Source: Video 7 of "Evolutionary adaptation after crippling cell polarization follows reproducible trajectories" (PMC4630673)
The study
The authors delete BEM1, a polarity gene whose product recruits Cdc24, the activator of the small GTPase Cdc42, to the membrane in Saccharomyces cerevisiae. They let populations evolve without it, then build strains with defined combinations of gene deletions and film how they polarize.

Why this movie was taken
It is one of a series (Videos 4–8) comparing genotypes under the same conditions. The cells here are haploid bem1∆ bem3∆ nrp1∆ triple mutants, as labelled in the frame. BEM3 encodes a GTPase-activating protein that inactivates Cdc42; NRP1 encodes an RNA-binding protein. The single grey channel shows Spa2-Citrine, which marks the polarity site and the cytokinetic ring. Cells grow in a microfluidic channel with constant media supply. Each frame is a spinning disk confocal maximum projection of seven planes 1 µm apart (488 nm laser, 200 ms exposure), one every 2 min; the printed clock (hh:mm) runs from 00:00 to 08:00. Single panel; no scale bar. Image size and intensity values are the same across the series.

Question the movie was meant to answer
In cells of this genotype, when, where and in how many spots does Spa2 gather over the cell cycle, and how does this relate to budding?

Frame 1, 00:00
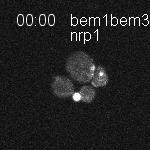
These haploid yeast choose one patch of cortex per cell cycle and build a bud there. Normally Cdc24 loads Cdc42 with GTP, and Bem1 brings more Cdc24 to where Cdc42 is already active, so one patch reinforces itself and outcompetes rivals. Spa2, a polarisome scaffold, gathers at that patch and the young bud tip, disperses as bud growth becomes uniform, and returns to the neck at cytokinesis. Without Bem1 this feedback loop is broken. Losing the GAP Bem3 should let Cdc42-GTP last longer; how loss of Nrp1 helps is less clear. The movie asks whether such cells can still focus Spa2 into one site and bud from it.

Polarity is already present in parts of this cluster of four cell bodies. The largest cell, perhaps enlarged by delayed budding, holds Spa2 in two unequal patches on the side facing its smaller neighbour, which could be competing sites or parts of one broad zone. That neighbour has a single compact focus. The two lower cells show mainly diffuse Spa2, so neither has an obvious patch of its own, but an intense round body sits between them. It could be a Spa2-filled small bud, a cytokinetic neck or fluorescent debris; whether it grows, splits or persists will decide.

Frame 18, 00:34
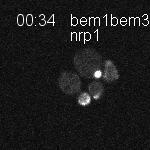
The largest cell resolves several competing polarity sites into one, so this genotype can still pick a winner without Bem1. Its two patches first spread into a crescent facing the neighbour, then broke into several foci around the lower cortex by 00:12. The lead then changed: at 00:14 the focus farthest from the neighbour was by far the strongest, at 00:16 a second had nearly caught up, and by 00:18 that second focus, nearer the neighbour, dominated and its rival faded. At 00:34 the winner is an intense round body, probably an emerging bud. Competition for limited polarity factors would explain this; longer-lived Cdc42-GTP without Bem3 might help a site survive long enough to win. The neighbour's focus broadened and dispersed by 00:12 without a visible bud, so polarization there was transient.

The intense lower body is a growing bud rather than debris or a neck: it enlarges while Spa2 spreads into uneven patches, suggesting less tightly focused growth. Its mother is unclear. The lower right cell shows Spa2 beside it at 00:22, only weakly at 00:28, and again at 00:34, more likely an unstable site of its own than a neck.

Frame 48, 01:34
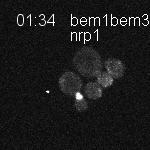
The winning polarity site in the largest cell did build a bud, so the competition seen earlier ended productively. The bud enlarges from 00:44 onward, with Spa2 concentrated in a crescent at its far side around 01:04–01:14, then spread through the bud by 01:34. That fits the usual switch from tip-directed to more uniform growth.

The older lower bud probably belongs to the left cell, where its contact now looks like a neck entering cytokinesis. Its Spa2 briefly forms an internal streak as a small spot appears where the two touch at 01:04; by 01:08–01:10 the spot is intense and the bud's body has lost about half its brightness. That exchange within about 6 min suggests Spa2 already in the bud relocates to the neck. The spot stays bright to 01:34, when it begins to elongate, so a new polarity site beside the neck is not fully excluded.

Elsewhere focusing fails: the largest cell's neighbour shifts Spa2 between cortical regions without budding, and the lower right cell's site vanished by 00:44, with only faint patches since. Success therefore varies among genetically identical cells, perhaps with cell-cycle stage or size.

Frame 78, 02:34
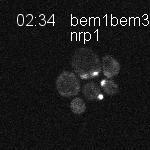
Two mother–bud pairs now divide, so sites won without Bem1 can complete a full cell cycle. In the largest cell, Spa2 returns to the bud neck by 01:44, condenses into an intense spot at 01:54–02:04, then splits at 02:14 into halves that part with mother and daughter. Such splitting is expected once a septum divides the neck. The left cell's spot likewise elongates, remains only on the daughter's side at 01:54, then disappears by 02:04, favouring the earlier neck interpretation, although its long persistence is unusual.

By 02:34 the largest cell has a bright focus and a weaker patch along the cortex that faced its daughter: probably division remnants giving way to new, competing sites near the old neck. The daughter keeps a spot at its birth site, either remnant or new polarity.

The lower right cell, which failed earlier, now focuses a faint crescent (02:14) into an intense round body, probably a nascent bud. The left mother, its daughter and the right neighbour hold no stable focus.

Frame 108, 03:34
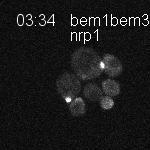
Two cells that had just divided choose new polarity sites by different routes, again without Bem1. In the largest cell, two foci coexist for about 16 min, with the lead swapping between them, until 02:54; at 02:56 only the one nearer its right neighbour remains, as expected if both draw on a shared pool of polarity factors. The winner then weakens around 03:14–03:18 and drifts along the cortex to the contact with that neighbour, with no clear bud, so having one site does not yet mean it is anchored. In projection, it could also belong to the neighbour.

The left mother gathers Spa2 weakly, loses it, rebuilds a crescent by 03:04 that breaks into patches, then focuses one intense spot at 03:24. It still protrudes at 03:34, probably a nascent bud near its previous daughter, as haploid axial budding would favour.

The lower right cell's body is confirmed as a bud: it enlarges as Spa2 spreads through it. The largest cell's daughter loses its birth-site spot by about 02:40, favouring a division remnant, while the left daughter shows only a faint cortical crescent.

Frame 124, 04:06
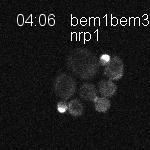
Both sites chosen in the last interval now drive bud growth, so Cdc42 polarity can become anchored without Bem1. The largest cell's focus stays compact until about 03:44, then enlarges into a round bud; the left mother's nascent bud also grows. By 04:06 Spa2 caps the far end of each bud and is fainter toward the base, as expected while the polarisome supports tip-directed growth.

The right neighbour meanwhile forms its own focus on its outer cortex at 03:38, then hops: Spa2 shifts farther round that side at 03:40, returns at 03:42–03:46, almost disappears at 03:48, and flares at one position or another until 03:54. By 03:56 it has lost the focus, leaving a weak crescent at 04:00. Such a site is established within 2 min but not held. Because it coexists with the upper bud, the largest cell is the likelier owner of that bud. The left daughter's crescent likewise breaks into small foci that disperse. These cells probably start polarization but cannot sustain it.

The older lower-right bud keeps diffuse Spa2 but shows a faint spot where it meets the central cell at 04:06, perhaps early return to the neck, which would make that cell its mother.

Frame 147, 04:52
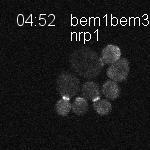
All three mother–bud pairs move from bud growth toward division, so sites established without Bem1 again carry through the cycle. The central cell is confirmed as mother of the lower-right bud: Spa2 forms a bar at their neck by 04:14, stays intense until 04:36, then separates at 04:44 into one focus on each side, consistent with division. The bar along the contact at 04:52 could be division remnants or new polarity beside the old neck.

The left mother's bud loses its cap by about 04:22, as tip growth gives way to more uniform growth, and by 04:52 Spa2 is at its neck. The upper bud makes this switch later, by 04:36; faint signal now at its junction with the largest cell supports that cell as mother.

The right neighbour forms patches at different cortical positions and loses each one, still without a bud. The cell below it makes one brief patch at 04:14. The left daughter starts a new crescent at 04:52. Initiation is therefore probably not these cells' main problem; stabilizing a site is.

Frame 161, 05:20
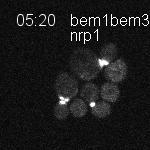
The two remaining mother–bud pairs enter cytokinesis without Bem1. As Spa2 gathers at the neck of the upper bud, the bud's body dims sharply between 04:52 and 04:56, which suggests existing Spa2 relocates there. Its bar condenses by 05:02, then broadens into an uneven, pointed mass by 05:20, perhaps beginning to separate. The left mother's neck is ahead: its compact spot breaks by 05:16 into two foci toward the mother and one toward the daughter. This could be a divided ring seen partly edge-on, or remnants plus a new adjacent site.

At the older lower-right division, the bar shrinks by 05:02 to one focus that persists and brightens beside the daughter. That favours new polarity, possibly a nascent bud, over a fading remnant, though its owner is uncertain.

The left daughter's crescent shrinks and disappears by 05:06, and the right neighbour's patch at 05:02 is equally brief. The largest cell shows a faint patch on its lower cortex by 05:16, too weak to call a site.

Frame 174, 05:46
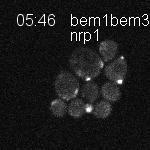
Both remaining pairs now divide, and their mothers start new polarity sites within minutes, but without Bem1 these sites are unstable. At the upper neck, Spa2 separates into mother and daughter foci by 05:32; the daughter's fades first. The largest cell's half brightens at 05:42, then weakens by 05:46 as a new focus appears on its lower cortex. That switch suggests two sites competing for shared polarity factors, although the first may be partly a division remnant. The left mother loses its neck signal after 05:28 and focuses Spa2 facing the central cell by 05:32, but by 05:46 this site has weakened into a streak.

The right neighbour polarizes at opposite ends: one focus is brighter at 05:42, the other at 05:46. It still has no clear bud, and the lower focus could belong to the cell below.

The lower focus persists and enlarges, supporting a nascent bud, probably the central cell's. Both lower-left daughters show only weak crescents.

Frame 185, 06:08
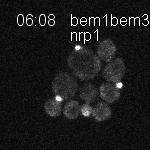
Several cells settle competing Spa2 sites into one, showing again that Bem1 is not required to pick a winner, though the search can be long. In the largest cell, the focus facing its newborn daughter and the one on its lower cortex alternately brighten and disperse until 06:00. At 06:02 a focus appears at the opposite pole; by 06:04–06:06 it is intense and the others are nearly gone, and it persists at 06:08. The speed suggests redistribution of a shared pool to a new site rather than sliding along the cortex; any axial cue near the old neck did not hold it.

The left mother's streak facing the central cell fades after 05:48 as a focus forms where it meets its younger daughter, beside the neck that has just divided. It stays compact there, so this cell returns to the position axial budding would favour. The right neighbour loses its upper focus between 06:00 and 06:02, after about 14 min with sites at both ends, while the lower one enlarges into a probable nascent bud. The cell below, the largest cell's first daughter, makes a separate transient patch at 06:00, favouring the right neighbour as owner.

The lower body is now confirmed as a bud: it enlarges while Spa2 spreads and dims, consistent with less tip-focused growth.

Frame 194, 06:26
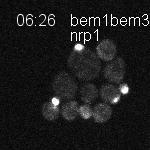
The three sites that won earlier now hold and probably drive bud emergence, so without Bem1 the slow step seems to be securing a site; growth follows readily. The largest cell's polar focus stays put and broadens into a protruding body, while its last faint patch facing the daughter is gone by 06:14, as expected if the winner drains the shared pool. The right neighbour's bud enlarges outward, still filled with Spa2. The site between the left mother and its younger daughter also enlarges, but a faint tail toward the daughter at 06:26 makes its owner uncertain.

The cell below the right neighbour, which is the largest cell's first daughter and repeatedly failed, gathers a diffuse patch on its outer cortex from 06:16 and condenses it into a focus by 06:24 as its cytoplasm dims. This separate site further supports the right neighbour as owner of the bud. One lower daughter makes only a brief spot at 06:14, whereas the central cell's bud keeps growing with dispersed Spa2.

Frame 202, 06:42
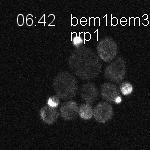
All three emerging buds grow, and the largest cell's first daughter, which failed repeatedly for about four hours after its birth, now secures a site, so without Bem1 early failure does not preclude later success. In this cell, below the right neighbour, the elongated patch tightens into a round focus by 06:32 and holds just outside its cortex through 06:42, probably a nascent bud.

The right neighbour's bud is furthest along. Its Spa2 favours the far side until about 06:32, then spreads in patches through an enlarging body by 06:36, fitting the switch from tip-directed to more uniform growth. The largest cell's bud, which polarized at a similar time, pushes outward but keeps Spa2 intense and compact, so this switch is not synchronous.

The left bud enlarges with Spa2 concentrated away from the left mother and dimmer on the side toward it. This, and a faint separate crescent on the younger left daughter's outer cortex at 06:42, makes the left mother the likelier owner.

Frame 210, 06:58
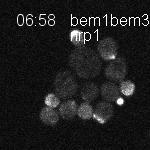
Two more daughters that had shown no lasting site now start polarizing, the central cell's daughter and the largest cell's youngest, after the largest cell's first daughter did so. Delayed polarization is therefore common in daughters of this genotype rather than a property of one cell. The largest cell's youngest daughter makes weak spots at opposite ends at 06:52, gathers Spa2 into a band at the end facing the right neighbour by 06:56, and condenses it into a focus at 06:58, as expected if one site outcompetes the other. The central cell's daughter flickers faintly at its outer cortex from 06:50, then builds an elongated patch with two brighter parts by 06:58. Neither site is yet secured.

The established buds advance at different rates. The left bud keeps Spa2 on one side until about 06:52, then spreads it through its body, joining the right neighbour's bud in more uniform growth. The largest cell's bud enlarges and stays bright away from its mother, probably still growing from its tip, although the printed label covers much of it. The newest bud, on the largest cell's first daughter, stays compact. The left mother's younger daughter loses its crescent, another failed attempt.

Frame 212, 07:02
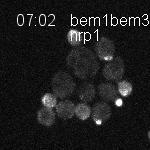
The central cell's older daughter turns one broad polarity zone into a single site within 4 min, a clear case of winner-take-all competition without Bem1. Its elongated Spa2 patch separates into two compact foci at 07:00. By 07:02 the one beside its neighbouring bud is nearly gone, while the outer one is intense. This is as expected if both draw on a limited pool of polarity factors, though merging between frames is possible. Whether the winner is anchored is not yet known.

The largest cell's youngest daughter is less settled. Its focus loosens into a faint band at 07:00, then Spa2 regathers nearer the middle of that cortex by 07:02, so the earlier focusing had not secured the site.

The largest cell's bud still shows a bright outer rim where it emerges from behind the printed label, so it has probably not finished tip-directed growth. The right neighbour's bud regains Spa2 on the side away from its presumed mother, so this is not a neck signal. The newest bud remains compact.

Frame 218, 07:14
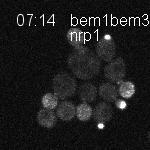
The largest cell's youngest daughter moves its polarity site from one pole to the other, as its mother did around 06:04, so competition without Bem1 can overturn even a well-focused site. Its Spa2 tightens facing the right neighbour at 07:04, then weakens as a crescent forms at the far pole by 07:06. The old site partly recovers at 07:08–07:10, but by 07:12 the far pole holds an intense focus, which stands alone at 07:14. This seesaw suggests two sites drawing on one limited pool rather than a patch sliding along the cortex. In cells with Bem1, a winning site can also lose polarity factors or vanish and reform elsewhere through negative feedback [PMC4728132], which could add to it here.

The central cell's older daughter keeps its winner, which now sits just beyond the cell edge, probably a nascent bud. The newest bud enlarges with Spa2 at its far side and a dimmer base, as expected for tip growth. The largest cell's bud loses its bright rim after 07:06 where it is not hidden by the label, probably the start of more uniform growth. The right neighbour's growing bud retains shifting patches, while a faint spot at their junction from 07:12 may be early Spa2 return to the neck.

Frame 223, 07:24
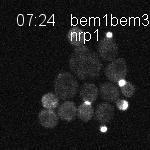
Two mother–bud pairs bring Spa2 back to their necks to prepare for cytokinesis, so sites won late or after repeated failures still carry through the cycle without Bem1. The right neighbour's faint neck spot becomes intense between 07:16 and 07:18 as its bud dims sharply, so existing Spa2 probably relocates there. This supports the early-return reading and confirms that cell as the mother. The central cell switches more gradually: faint signal at its neck from about 07:16 becomes a short bright bar by 07:24, confirming its ownership of that bud, though the bud began earlier. Neither neck has visibly split.

The largest cell's youngest daughter keeps its far-pole site, which by 07:24 sits just outside the cell edge, probably a nascent bud; its reversal therefore ended in a stable choice. The central cell's older daughter likewise pushes its focus farther outward. The newest bud keeps growing with Spa2 capping its far side, while a lower-left daughter makes only a brief spot at 07:18.

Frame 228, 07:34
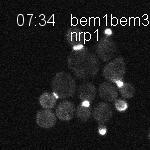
The largest cell and the left mother now bring Spa2 back to their bud necks, so all four older mother–bud pairs are at or near cytokinesis. At the largest cell's neck, faint signal from 07:26 builds slowly, then becomes an intense bar between 07:30 and 07:34 as the bud's body dims. As in the right neighbour, this suggests existing Spa2 relocates. The left bud forms a short bar at its contact with the left mother from 07:32, settling that cell as its mother.

The two pairs ahead have not clearly split: the central neck's bar thickens into a compact mass, while the right neighbour's focus gains a faint extension along the mother's side by 07:34, perhaps early separation or new polarity.

Both daughters that polarized late, the central cell's and the largest cell's youngest, now grow buds; the central daughter's shows a distal cap and dimmer base from 07:30. The newest bud on the largest cell's first daughter spreads its cap around much of its periphery by 07:34, probably starting more uniform growth.

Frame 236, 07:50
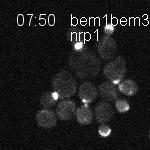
The two leading mother-bud pairs now divide, while the two behind them tighten their necks, so late division proceeds in order without Bem1. The right neighbour's Spa2 resolves by 07:42 into foci on the mother and daughter sides. This favours early separation as the reading of its 07:34 extension. By 07:50 the mother keeps a compact focus, whereas the daughter's has loosened into patches as its body brightens, suggesting Spa2 is released from the neck. The central neck splits between 07:44 and 07:48, and both halves then weaken. These necks held intense Spa2 for about 20–24 min before splitting, while earlier ones took from about 22 to nearly 40 min. This phase therefore varies, but far less than site selection, which ranges from minutes to hours.

The largest cell's bar shortens into a compact spot, as expected if the cytokinetic ring constricts. The left bud dims as its neck signal intensifies by 07:40, again suggesting relocation.

Both late-polarizing daughters enlarge their buds with a distal Spa2 cap and dimmer base, confirming that the far-pole site of the largest cell's youngest daughter was productive. The newest bud on the largest cell's first daughter grows with shifting peripheral patches.

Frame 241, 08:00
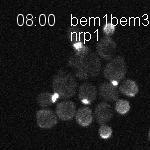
The central cell and right neighbour keep or rebuild Spa2 sites beside their old necks soon after division, while their daughters do not, so without Bem1 mothers can repolarize quickly. The central daughter's remnant is gone by 07:52, whereas its mother's weakened half becomes a broad crescent by 07:54 and an intense compact focus by 08:00. That broadening and refocusing favours new polarity over a passive remnant, perhaps guided by axial landmarks. The right neighbour's focus just persists, so it could still be either. Both new daughters show only faint crescents on cortex away from the old neck by 07:58–08:00, perhaps first attempts of their own.

The left neck's spot elongates into two lobes by 07:58–08:00, probably the start of separation. The largest cell's neck stays intense, with a faint diffuse patch on the mother's side that is too weak to interpret.

The buds of the largest cell's youngest daughter and the central cell's older daughter lose much of their caps as Spa2 fills their bodies, and the newest bud becomes nearly even, fitting the switch to more uniform growth. The movie ends with several cycles completed, but the two lower-left daughters still lack a lasting site.

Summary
Budding yeast grow by focusing Cdc42 at one cortical site; the polarisome scaffold Spa2 reports that site and later the neck. Here Bem1, which normally reinforces active Cdc42, is absent, as are Bem3 and Nrp1. The cells still polarize, bud and divide. In the largest cell one focus led at 00:14, but another overtook it by 00:18, became a bud, and its neck signal split from 02:14. The next cycle followed the same order: a focus, a growing cap (04:06), dispersal through the bud, then return to the neck (04:56). Other cells often lost sites before budding. The right neighbour hopped between positions (03:38–03:54), later held sites at both ends for about 14 min, and settled on one at 06:02. The left mother's first daughter, born around 02:00, never kept a site, nor did its second, born around 05:25. Other daughters succeeded late: the largest cell's first daughter focused a lasting site only at 06:24, and its youngest reversed its polarity by 07:12 and then budded. By 08:00 the original four cell bodies and one small bud had become 16 bodies, counting attached buds. Competition for a limited pool of polarity factors, shown in cells with Bem1 [PMC4728132], probably explains the single winners.

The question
The movie answers the descriptive question largely, but the genetic one only partly. Before budding, Spa2 gathers in one to several transient cortical sites, which may flicker, switch or disappear; two strong foci can coexist for about 14–16 min. A bud emerges where one compact focus persists (06:08, 07:14). Spa2 then caps the bud (04:06), spreads through it, and returns to the neck (04:56, 07:18), where it splits at division (02:14, 07:42). No cell visibly grew two buds from simultaneous sites. Some ownership calls are uncertain because projection overlaps neighbours. A modelling study proposes that losing Bem3 lowers the ratio of GAPs to Cdc42 enough for a Bem1-independent mechanism to polarize the cell [PMC10579396]. This movie cannot show what losing Bem3 or Nrp1 contributes, and Spa2 only reports Cdc42 activity indirectly.

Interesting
1. Polarity jumps between poles. The largest cell (06:00–06:04) and its youngest daughter (07:04–07:14) abandoned sites for the opposite pole, then budded there, whereas the left mother returned beside its last neck (05:52). Landmarks may hold sites weakly, or negative feedback may topple winners, as known in cells with Bem1 [PMC4728132]. Budding far from the birth site is not enough to blame the mutations, because outer cells in the series' wild-type movie also bud outward. The jumps are clear; the cause is a guess. Test: image a Cdc42-GTP sensor faster, with and without Rsr1, and with Cdc24 that cannot be phosphorylated.

2. Success varies widely, and size alone seems insufficient: the small central cell budded at least twice, while one lower-left daughter went about six hours without a lasting site. Mothers refocused soon after division; four daughters needed hours or never did. Polarity-protein levels or G1 state may differ. Moderate confidence, few cells. Test: track volume, Whi5 and Cdc42 abundance across many lineages.

3. Spa2 returns to the neck abruptly, within 2–4 min in some pairs (04:54–04:56, 07:16–07:18), as the bud's body loses about half its signal; the central cell is slower. In cells with Bem1, Spa2 also reaches the division site a few minutes before ring contraction [PMC5895073]. Necks then stay bright for about 20–40 min before splitting, so later steps vary less than site selection and may be less sensitive to losing Bem1. Moderate confidence. Test: photoconvert bud Spa2 and co-image Myo1.

